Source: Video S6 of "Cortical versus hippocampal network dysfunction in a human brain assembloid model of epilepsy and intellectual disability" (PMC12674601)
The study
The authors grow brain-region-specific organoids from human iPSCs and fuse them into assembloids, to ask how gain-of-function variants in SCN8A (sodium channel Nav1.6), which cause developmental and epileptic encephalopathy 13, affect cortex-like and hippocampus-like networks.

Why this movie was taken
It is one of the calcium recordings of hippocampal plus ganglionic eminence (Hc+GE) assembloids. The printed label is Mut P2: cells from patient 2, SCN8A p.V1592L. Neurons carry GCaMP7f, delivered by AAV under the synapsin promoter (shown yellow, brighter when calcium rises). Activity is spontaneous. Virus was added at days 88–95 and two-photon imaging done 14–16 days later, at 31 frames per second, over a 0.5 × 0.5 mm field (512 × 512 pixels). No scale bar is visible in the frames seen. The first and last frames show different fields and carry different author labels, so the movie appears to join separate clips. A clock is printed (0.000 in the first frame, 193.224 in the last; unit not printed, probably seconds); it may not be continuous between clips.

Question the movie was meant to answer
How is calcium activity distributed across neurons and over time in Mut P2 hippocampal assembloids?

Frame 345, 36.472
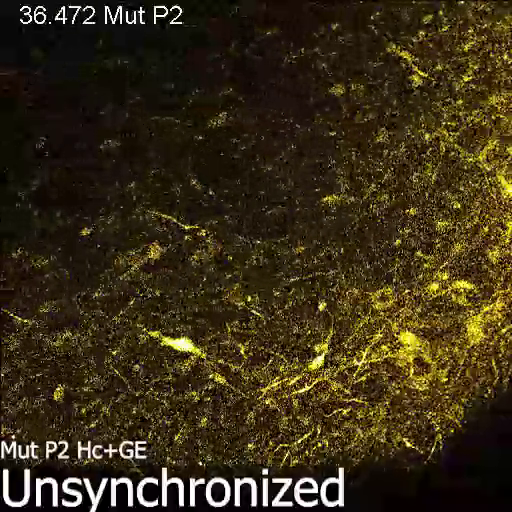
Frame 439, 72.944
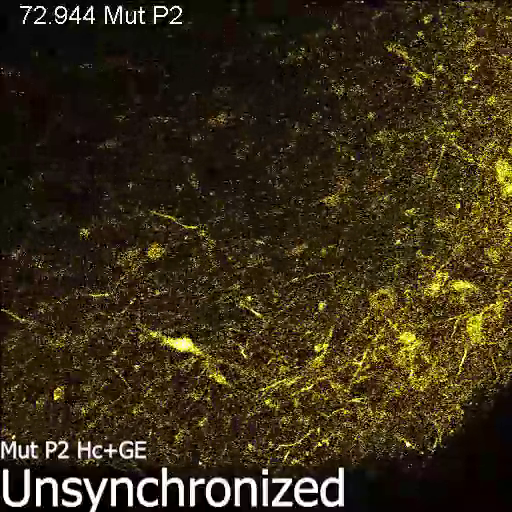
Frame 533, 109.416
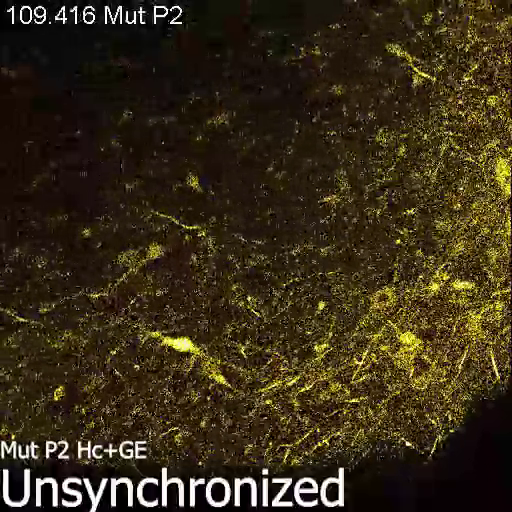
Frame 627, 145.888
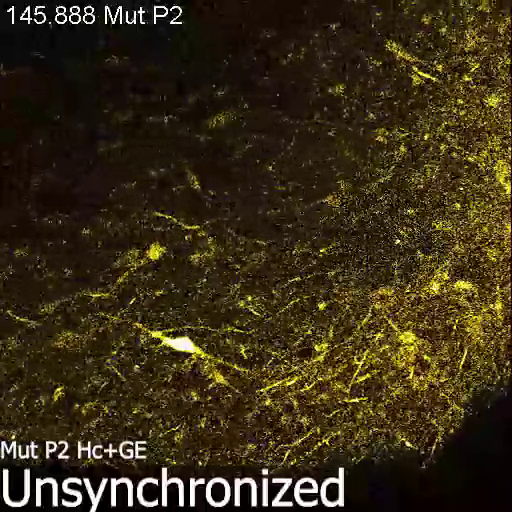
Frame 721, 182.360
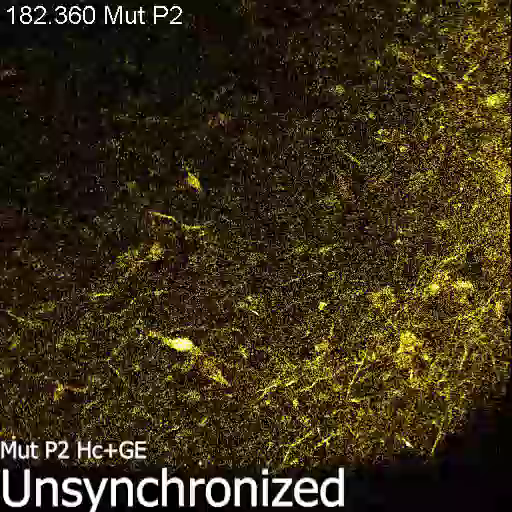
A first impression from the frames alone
One neuron discharges through its whole arbor nine times without igniting the field, with shorter waits near the end. Seen: the soma, both processes and fine branches fill together at about 31, 63, 88, 111, 133, 144, 168, 184 and 192 s, while the multipolar and ring-like cells do not respond. Waits run from 32 s down to about 9 s, with one early 11 s gap. The soma still looks near-clipped at 182 s, about 14 s after its last discharge. Established: spikes invading dendrites open calcium channels, and Nav1.6 supports repetitive firing. Inference: this may be a slow intrinsic burster, possibly a GABAergic cell, which would explain why such strong discharges recruit nobody. Periodic unseen input would also fit.

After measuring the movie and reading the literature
One neuron fires repeatedly while neighbours stay quiet
In lab-grown hippocampus-like tissue carrying an epilepsy mutation, one large spindle-shaped neuron lit up across its branches nine times in about three minutes without a detectable response in the field around it, and two mapped neurons in mutation-corrected tissue also fired repeatedly in isolation.

What cannot be tested comes first: there are no blockers, no cell markers and no movie of Ctrl 2, the control used for patient 2. Cause, identity and any mutation effect therefore stay open.

What is seen is solid. In one 'Unsynchronized' field, one large spindle-shaped neuron lit up nine times in 193 s, with branch, processes and soma rising together in 9 of 9 events. There is no drift, and the event-triggered map is neuron-shaped, with distal segments that are probably its own. Branches clear in about two seconds and the soma in five to eight.

The field does not ignite. None of 16 other regions had a significant mean response, and the mean of 791 surrounding blocks was null early and late. Against this, a block over the ring-like cell and one at the branch tip slightly exceeded chance; one cell fired with 1 of 9 events; and a cruder rerun with a partial mask and four events left 10 of 813 blocks above threshold. Those ten were not mapped and may be the unmasked distal arbor. I claim no field-wide ignition, not zero recruitment.

Two details change. The soma at 182 s is at rest. Shortening waits (rho -0.88, p 0.0065) were noticed afterwards in eight waits of one cell, and a rate test is not significant. Comparison cells give rank trends from -1.0 to +1.0 on three to nine waits, so little weight belongs here.

Repetition is not special to the mutant. Six repeaters from other movies, chosen because they repeated, all had a null field mean. Two isogenic-control cells, one cortical (10 events) and one hippocampal (4 events), had no block above chance; three others had two blocks each. None filled so large an arbor nine times. The interval CV of 0.40 lies within the comparators' 0.37-1.51.

The source paper reports comparable asynchronous activity in all four hippocampal groups and plots decorrelated traces in Figs 3G and 2I, without, in the passages read, describing this cell. The supplement legends seen are not about calcium imaging; one argues, from similar SCN8A expression, against a pure cell-autonomous effect. The nearest outside paper opened shows individual, unsynchronised firing in human organoids.

The best account is asynchronous firing of one well-labelled neuron. That one neuron should not ignite a field needs no inhibitory identity (established knowledge), and no suppression was found. The Nav1.6 slow-burster idea remains a hypothesis. A useful test is the group's own per-cell interval CV, compared between Ctrl 2 and patient 2 over many recordings.

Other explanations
1) Slow intrinsic burster caused by Nav1.6 gain of function. For: CV 0.40; persistent current is a known effect of these variants per the paper. Against: control cells also fire repeatedly and alone (2 cells); the supplement says similar SCN8A expression across batches argues against a pure cell-autonomous effect (Fig. S4C legend). Decisive test (blockers, Nav1.6 inhibitor, Ctrl 2) cannot be run. About 10%; intrinsic bursting of any cause perhaps 35%, overlapping the leading account.
2) GABAergic cell. For: spindle soma; GE tissue fused in. Against: no marker; no significant suppression of neighbours; single excitatory cells also need not recruit. About 35% for identity, untestable.
3) Periodic synaptic input from unseen cells. For: one optical plane; a small 54 s event. Against: the visible cell at (195,180) does not lead it (mean lag 15.9 vs 18.7 s expected, p=0.22). About 35%, open.
4) Weak recruitment that the movie cannot resolve. For: the marginal blocks by the ring cell and branch tip and 10 unmapped blocks. Against: ring-cell ROI shows no response (p=0.23); all are near the cell's own arbor or unmapped. About 15%.
5) Artefact. Against: no drift, neuron-shaped event map, different decay in branch and soma. Under 2%.
6) Run-up from light exposure or tissue decline, for the shorter waits. For: rho -0.88. Against: post hoc; Laplace not significant. One S5 cell has rho -1.0 over four waits and an S4 control cell +1.0 over three, so short runs scatter to either extreme. About 15% as cause of the trend.

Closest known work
Nearest: PMC12674601 (source, opened in passages): reports and plots asynchronous activity as a class in the same experiment, and this movie is one of its examples. Left as new: the description of 1 cell, its arbor-wide events and eight waits. PMC6739638 (opened, passages): intact human cerebral organoids at days 76-104 show spontaneous individual activity with little synchrony; after CNQX activity recovers without synchronisation in dissociated networks. Same solitary firing; differs in no SCN8A variant and, in the passages read, no arbor or interval analysis. PMC13054417 (opened, passages): the group's protocol; default frame period 0.3875 s, matching clock steps in seconds, and per-ROI CV of inter-spike intervals. PMC11529981 (opened, passages): Scn8a gain-of-function mouse PV interneurons have more persistent current and depolarisation block; no slow bursting in passages read.

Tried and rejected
Drift and repeated frames: none. Soma plateau at 182 s: refuted. Drive by the cell at (195,180): no lag relation, p=0.22, though only 7 of its events were scored. Delayed recruitment or suppression: field mean null, one late block marginal. Propagation order: not resolvable. First ICA screen of other movies found nothing but recovered only 3 events of the (195,180) cell, so its empty result does not count. The block detector recovered the nine events; its co-activation score (6.3 for the main cell) counts the cell's own branches and was not used as evidence. Single-component rerun for the main cell found only 4 events and left 10 of 813 blocks above threshold, reported as an adverse result. Literature searches for a solitary whole-arbor repeater in SCN8A organoids found none. Not run, cannot be: blockers, markers, Ctrl 2 comparison.

